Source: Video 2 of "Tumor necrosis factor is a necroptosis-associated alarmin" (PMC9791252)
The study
The authors ask which molecules released by cells dying by necroptosis, a lytic form of programmed death, cause inflammation, and how necroptosis affects TNF, which is made as a membrane protein and cut by ADAM proteases.

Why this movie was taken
It is one of three matching live-imaging movies of human 293T cells: (1) cells with doxycycline-inducible MLKL 1-201, a construct that triggers necroptosis; (2) the same construct in cells lacking ADAM10 and ADAM17; (3) wild-type cells. The file number points to condition 2, but nothing printed in the frames confirms the genotype, so conditions 1 and 3 remain possible. Single-panel overlay: brightfield; red, mCherry-tagged TNF reporter; green, Alexa488 nanobody in the medium that binds the reporter's C-tag only once it is cleaved. Doxycycline 1 µg/ml; imaging began about 4 h later, one image every 6 min. Printed clock 0 to 6 h; scale bar length not printed.

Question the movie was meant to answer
Does a cleaved-TNF signal appear in these cells, when and where, and how does it relate to TNF location and changes in cell shape?

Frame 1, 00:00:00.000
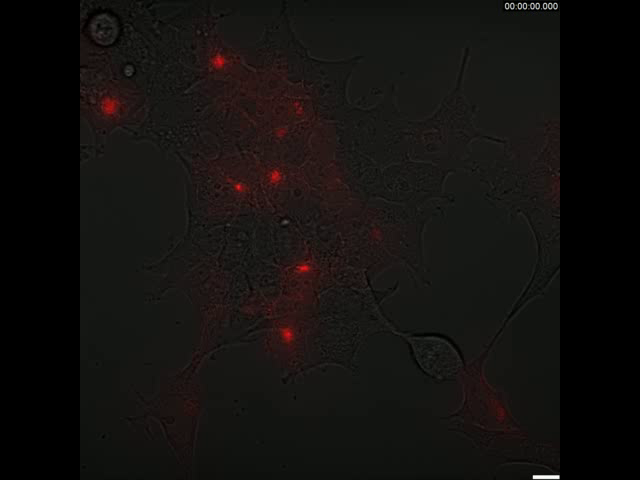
These human 293T cells make an mCherry-tagged TNF reporter. TNF is normally built as a membrane protein, carried through the ER and Golgi to the cell surface, and cut there by ADAM proteases, chiefly ADAM17, which releases its outer part. The Alexa488 nanobody waits in the medium and should bind the reporter's C-tag only after that cut. If these cells carry MLKL 1-201, doxycycline given about 4 h earlier is driving production of this killer fragment, which in other work assembles at the plasma membrane and permeabilises it. The experiment asks whether membrane failure brings TNF cleavage with it, possibly without ADAM10 and ADAM17, though the frame cannot confirm the genotype.

For now the population looks largely intact. Most cells lie flat in joined sheets with thin processes still anchored, while one thicker, spindle-shaped cell stays tethered to its neighbours and one cell is rounded, which could mean division, detachment or early death. Reporter level varies between cells; TNF-mCherry forms a faint haze through many of them plus usually one compact bright cluster, probably Golgi or nearby recycling endosomes, so much of it still appears to be inside. No nanobody signal is detectable, so there is no evidence yet of cleaved TNF.

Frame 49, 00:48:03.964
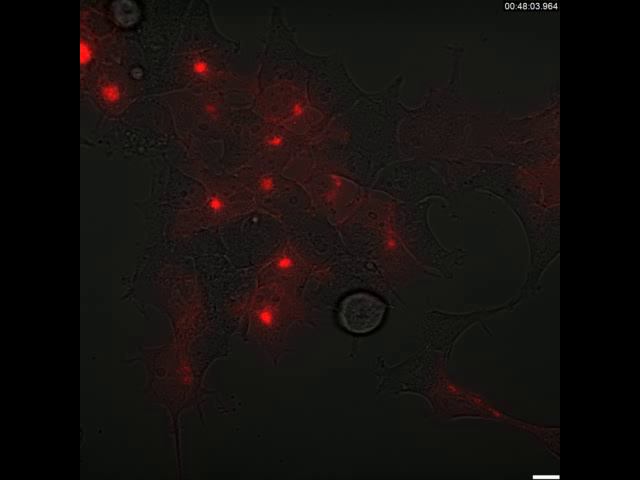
These cells are still alive enough to divide and crawl, so no widespread membrane failure has set in. The tethered spindle-shaped cell of the first note was in mitosis: by 12 minutes it pinched at its middle while its ends blebbed, as cortical tension often makes cells do in cytokinesis, and the two daughters then separated and flattened by about 36 minutes. That blebbing belongs to division, not necroptosis. A flat, reporter-poor cell beside them, probably a neighbour rather than a daughter, then rounded up within roughly 12 minutes; early mitosis is the likeliest reason, but early death remains possible until it divides or swells.

TNF-mCherry brightens gradually in many cells, both in the compact juxtanuclear clusters and in the surrounding haze. Reporter synthesis is probably outpacing its loss, though a focus change could contribute. Most visible TNF remains in those clusters, and no nanobody signal appears, so cleaved TNF is still undetected.

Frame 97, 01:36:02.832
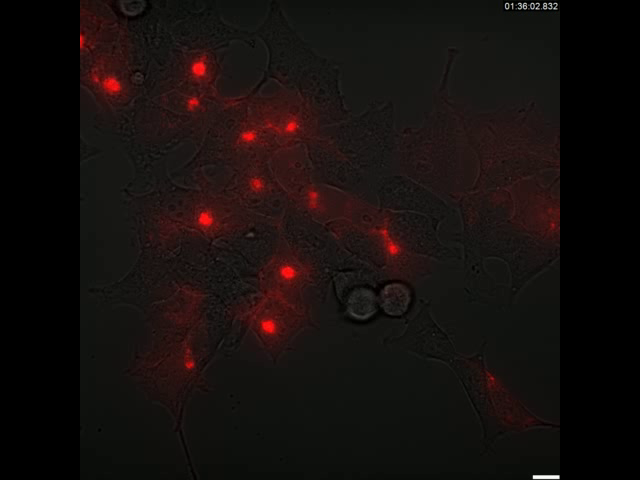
The round cell beside the sheet was indeed in mitosis. It stays round and smooth-edged until 1:12, then has split into two by 1:24, roughly half an hour after rounding. This removes early death as the reason for its rounding. Both daughters are still round and touching at 1:36 and have yet to respread. Elsewhere the sheet keeps remodelling: cells pull apart to open a gap on one side while others spread into the large cell-free space on the other, which takes working actin and adhesion. About 5.6 h into doxycycline, no visible cell swells or collapses, so any MLKL 1-201 present has probably not reached a lethal level at the membrane.

TNF-mCherry continues to build up gradually in several juxtanuclear clusters, including one that was barely visible earlier. The clusters stay compact as the cells move, which fits the Golgi or recycling endosomes, with synthesis probably still exceeding loss. No nanobody signal is detectable, so cleaved TNF remains undetected.

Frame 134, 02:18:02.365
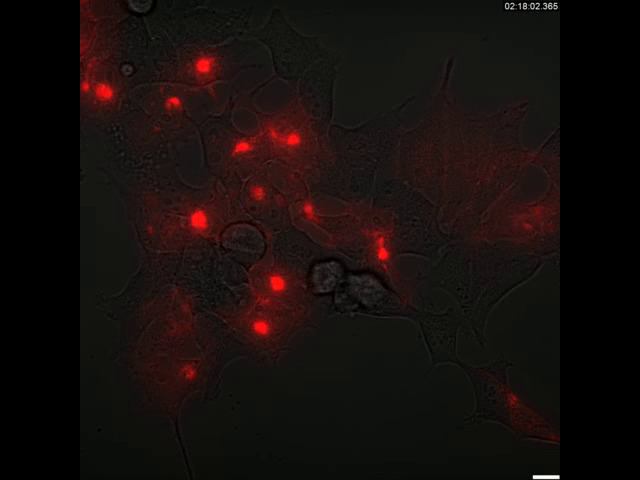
The changes at the sheet edge look like another division, not lytic death. A flat reporter-poor neighbour lying behind the two touching daughters begins to lift at 1:36 and becomes a large smooth sphere by 1:54, overlapping one daughter. By 2:12 that sphere is gone, and a round body about four-fifths of its diameter, so near half its volume, stands in its place with a second lobe beside it. The first division showed the same size step from mother to daughters, so the neighbour probably rounded up and divided, although the overlapping cells hide its furrow. Swelling then collapse is what membrane permeabilisation by MLKL would also produce as water enters and contents escape. Against that, a thin flat margin spreads beneath the bodies from 2:00, which takes working actin.

A reporter-poor cell inside the sheet also rounds up between 1:42 and 1:54, then holds a smooth outline; a faint central band favours mitosis over ballooning.

Elsewhere cells keep moving and TNF-mCherry stays concentrated in juxtanuclear clusters. No nanobody signal appears, even at the round bodies, but they hold so little reporter that they test cleavage poorly.

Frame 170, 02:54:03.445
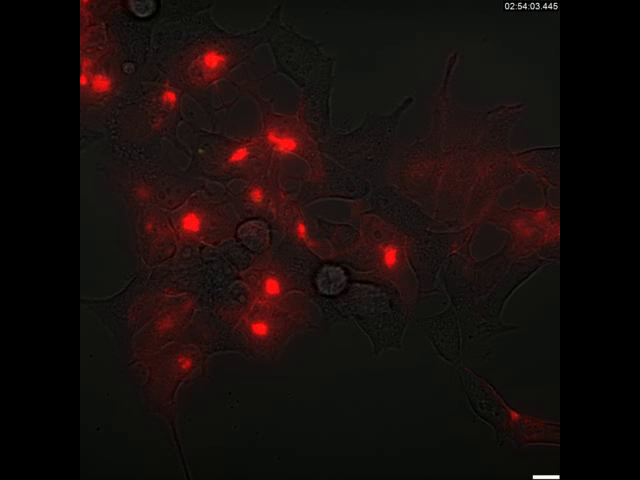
The round cells at the sheet edge are alive and respreading after division. Between 2:18 and 2:36 two overlapping lobes lie there; they then flatten together while a broad thin edge pushes into the free space and is well spread by 2:54, which needs an intact membrane and working actin. Their companion stays round and smooth. A straight dark line crosses it from 2:48, but its size, near half the volume of the sphere that came before it, fits a daughter slow to respread better than a new mitosis. The banded cell inside the sheet abruptly becomes smaller and rough by 2:36, then regains a smooth outline beside a second lobe, so it probably divided too, with the blebbing that often accompanies cytokinesis.

Smooth rounded clear areas multiply between cells. They probably are gaps opened by contracting edges, though membrane ballooning is not excluded.

TNF-mCherry stays mostly juxtanuclear. The first possible nanobody signal appears at 2:36 as one faint, persistent speck away from the bright clusters, with some mCherry overlap. It could be cleaved TNF, but a single speck could equally be nanobody aggregate or autofluorescent material.

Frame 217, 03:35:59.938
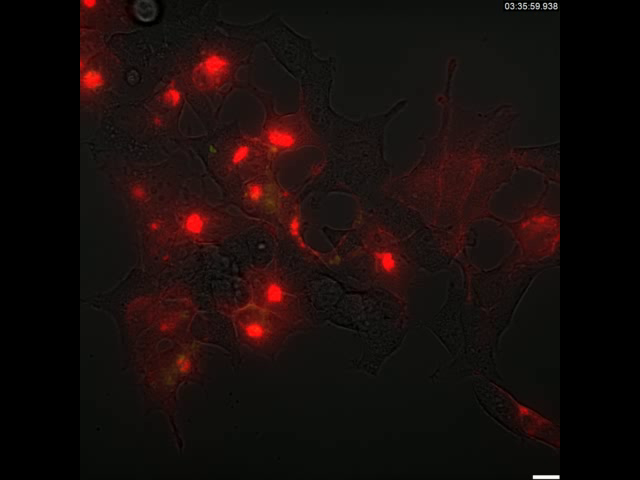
Reporter cells now give a nanobody signal in several places, the first convincing sign of cleaved TNF. It emerges gradually from about 3:00 to 3:12, along the contact between two reporter cells and as a diffuse patch beside one juxtanuclear cluster, then appears by 3:30 at a gap's lower edge, in the lower sheet-edge cell and in a bright reporter cell at the sheet's upper corner. It favours cell borders and the periphery of clusters. In other work, shedding of TNF leaves an N-terminal fragment in the membrane (PMC10509304); if that stub carries the newly exposed tag, which is my guess, signal would stay on the cell that was cut. Uptake, entry through leaky membranes or binding to uncut surface TNF are also possible. If ADAM10 and ADAM17 are absent, real cleavage would need another protease.

These positive cells still look spread. Two reporter-poor round cells lose their sharp, refractile outline, one by about 3:12, the other between 3:24 and 3:30 after putting out fine fibres onto the substrate. Their outlines stay intact as they flatten, so respreading after division is likelier than lytic leakage. Clear spaces enlarge with TNF-mCherry along their rims and look as featureless as open medium, so they are probably gaps, and a long process retracts; adhesion is probably weakening.

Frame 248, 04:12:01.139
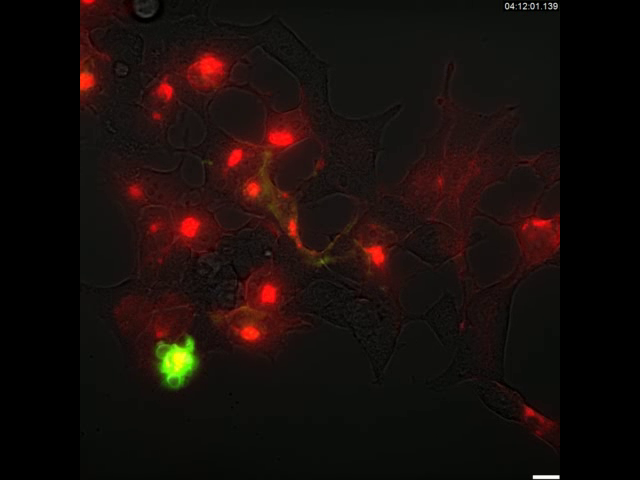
The reporter cell at the lower sheet edge now contracts and blebs, the first plausible death in this field. Nanobody signal comes first: already faint at 3:36, it climbs steeply from 3:42 while the cell is still spread, and by 4:00 covers its body and a process reaching its neighbour. Between 4:00 and 4:12 the cell pulls in its processes, rounds up and brightens sharply. Compaction concentrates the signal, but cannot explain the earlier rise.

Ring-shaped bleb outlines place much of the nanobody at the plasma membrane, while its overlap with mCherry at the centre could be entry through a leaky membrane or simply overlying surface. Blebbing fits MLKL damage, but apoptosis remains possible. Blebbing alone does not bring nanobody: in a companion movie of this experiment, reporter cells contract and bleb just as fast with no detectable binding. Surface signal that persists fits tag left on a membrane-anchored stub, receptor-held TNF or uncut surface TNF.

A thin reporter cell along the central gaps gains signal slowly without rounding. Several cells with brighter TNF clusters remain nearly nanobody-negative, so reporter level alone does not predict binding.

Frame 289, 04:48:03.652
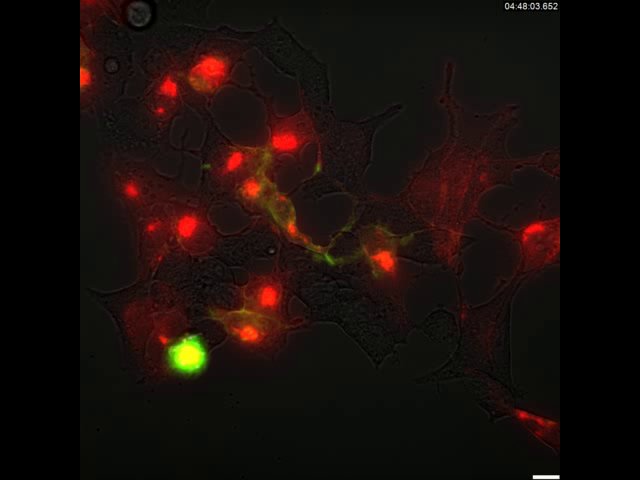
The blebbing reporter cell settles into a compact ball rather than bursting. Its large blebs shrink or merge between 4:12 and 4:30, and by 4:48 it is nearly smooth and still intensely nanobody-positive. Lytic death usually swells a cell, so this contraction weakens the case for MLKL lysis. Apoptosis, or living cortical contraction, fits as well. Retained mCherry does not prove an intact membrane, since membrane-bound TNF would stay behind. The overlap now fills the cell's centre, but rounding stacks surface over interior, so nanobody entry is unproven.

Spread cells gain signal slowly, without rounding: along the central thin cell and its processes, at the shared border of the lower pair, around the reporter cell across the gap, and beside a large upper cluster. Most bright cores stay nanobody-poor, supporting binding at the surface or in peripheral compartments, whether that TNF is cut or not.

A reporter-poor cell among the lower-right neighbours draws in its edges and domes up between 4:30 and 4:48, but never becomes a bright, fully detached sphere. Simple edge retraction is likeliest; mitosis and early death both remain possible, and without reporter the nanobody cannot distinguish them.

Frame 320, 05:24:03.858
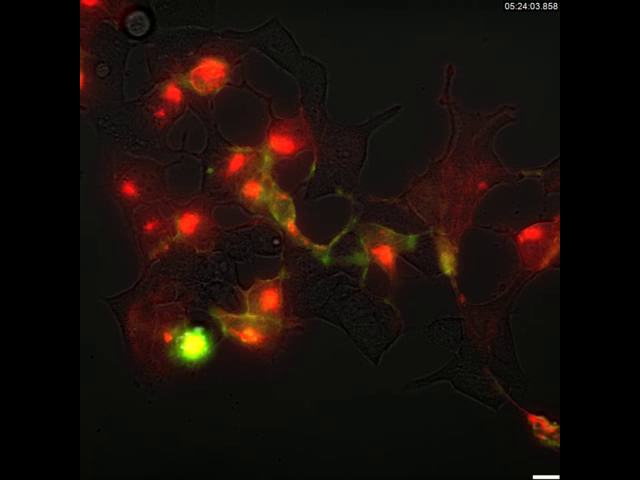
Nanobody binding keeps spreading to more reporter cells, mostly at thin, contracting or adhesive regions of the surface. The large, dim reporter region shows this best: its lower end narrows to a stalk and gains nanobody signal there from about 5:00, forming a compact patch with overlapping mCherry by 5:24 while the main cell body stays nearly negative. Crowding of surface TNF as this end retracts explains only part of that, because mCherry in the patch about doubles while nanobody rises far more; local cleavage or uptake remains possible. The lower pair now carries nanobody along most of the upper cell's outline, and the upper cell with the large TNF cluster has a thin nanobody rim, both without blebbing.

The reporter cell at the far lower right stays elongated until 5:18, with faint nanobody on its thin tail and edges by 5:12 to 5:18, then contracts abruptly by 5:24 into a lobed body with nanobody around its rim. Binding leads contraction here by only one or two images, so early retraction or death are both possible. The bright ball still carries changing small blebs; it neither bursts nor swells, which argues further against typical lysis. The reporter-poor cell that domed at 4:36 is angular again by 4:54 and keeps alternating between the two shapes, favouring survival.

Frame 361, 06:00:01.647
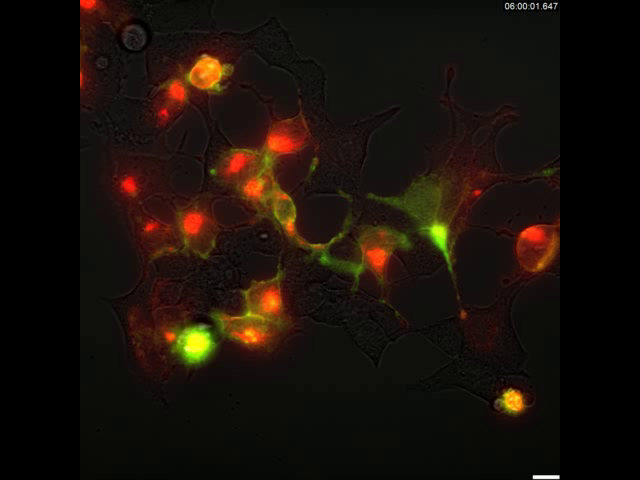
Two more reporter cells now contract and bleb, making three in all. The far lower-right cell shows clear blebs by 5:30, draws in its tether by about 5:48 and becomes a compact ball, its nanobody signal spreading from the rim to overlap mCherry throughout. The upper cell with the large TNF cluster, already rimmed with nanobody, brightens from about 5:30, roughens at 5:48 and clearly blebs by 5:54, so binding again precedes blebbing. Neither bursts, so apoptosis and MLKL damage both remain possible. The cell at the right edge rounds into a smooth oval with nanobody mainly along one side, which could be retraction or early swelling.

The stalk brightens strongly between 5:24 and 5:42, and diffuse nanobody fills an adjoining flat body and its side process. Their dim mCherry haze barely changes meanwhile, whereas the dim cell beside them holds more mCherry yet almost no nanobody. The sharp boundary suggests a separate, overlapping reporter cell, and binding clearly does not follow total reporter. That cell may expose more cut TNF, or let nanobody enter through a leaky membrane.

Reporter-poor neighbours mostly stay spread and nanobody-negative, so binding probably needs TNF, but cleavage and genotype remain unproven.

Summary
These human 293T cells make mCherry-tagged TNF, which builds up mainly in compact juxtanuclear clusters, probably Golgi or recycling endosomes. Normally TNF moves on to the surface, where ADAM proteases release its outer part. MLKL 1-201, if present, should permeabilise the plasma membrane.

Until about 2:54 the cells divide, crawl and respread, so most membranes still work; reporter brightens but cell-bound nanobody is absent. One doubtful nanobody speck appears at 2:36. From about 3:00 to 3:36 binding emerges gradually at cell contacts and beside clusters, then spreads along borders and processes of many reporter cells while gaps between cells enlarge. One reporter cell contracts and blebs between 4:00 and 4:12, then persists as a bright ball. Two more follow: the far lower-right cell contracts by 5:24 and blebs by 5:30, and the upper cell blebs by 5:54. None visibly bursts, so MLKL damage, apoptosis and non-lethal contraction all remain possible. Most reporter-poor neighbours stay spread and nanobody-negative.

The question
Partly answered. A nanobody signal clearly appears: it is absent at 0:00 and 1:36, convincing by 3:36, and widespread at 4:48 and 6:00. It lies mostly at cell borders, processes and bleb rims, while most bright TNF clusters in spread cells remain nanobody-poor. Binding precedes blebbing by about half an hour or more in the first cell, by about an hour or more in the upper cell, and precedes contraction by only 6 to 12 minutes in the third; many positive cells never round, so rounding is not required.

The two companion movies help. In one, nanobody coats some cells from 0:00 and covers many by 1:36, including round cells with bright rims. In the other, reporter cells become bright and some contract and bleb, yet only isolated specks appear. If nanobody and display were the same, neither abundant reporter nor blebbing is enough for binding, which supports real cleavage here; uncut surface TNF or leaky entry is still not excluded. The negative movie carries file number 1, listed as MLKL 1-201 with ADAMs intact, so the files may not follow the listed order. Neither MLKL dependence nor ADAM independence can be judged.

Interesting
1. One flat body and its stalk bind nanobody strongly by 6:00 while the dim cell beside them holds more mCherry and binds almost none. The body's own mCherry hardly changes as nanobody rises. It could expose more cut TNF, or be a leaky cell. Sure of the mismatch, unsure of its cause. Test with a membrane-impermeant DNA dye, a C-tag-free reporter and an uncleavable TNF mutant.

2. Blebbing cells become compact and remain so; the first lasts nearly two hours. This could be apoptosis, MLKL damage limited by membrane repair, or living cortical contraction. Fairly sure of the persistence, unsure of the pathway. Test with caspase and ROCK inhibitors, a caspase reporter, dye entry and ESCRT-III imaging or depletion.

3. The three blebbing cells all carry reporter, while reporter-poor neighbours mostly survive. Reporter cells might express more MLKL 1-201, or TNF overproduction might stress them. In the nanobody-negative companion movie some cells with little visible reporter also bleb, so reporter is not always required. Low confidence with three cells. Test with tagged MLKL, reporter without doxycycline, TNF-receptor blockade and blinded counts across many fields.

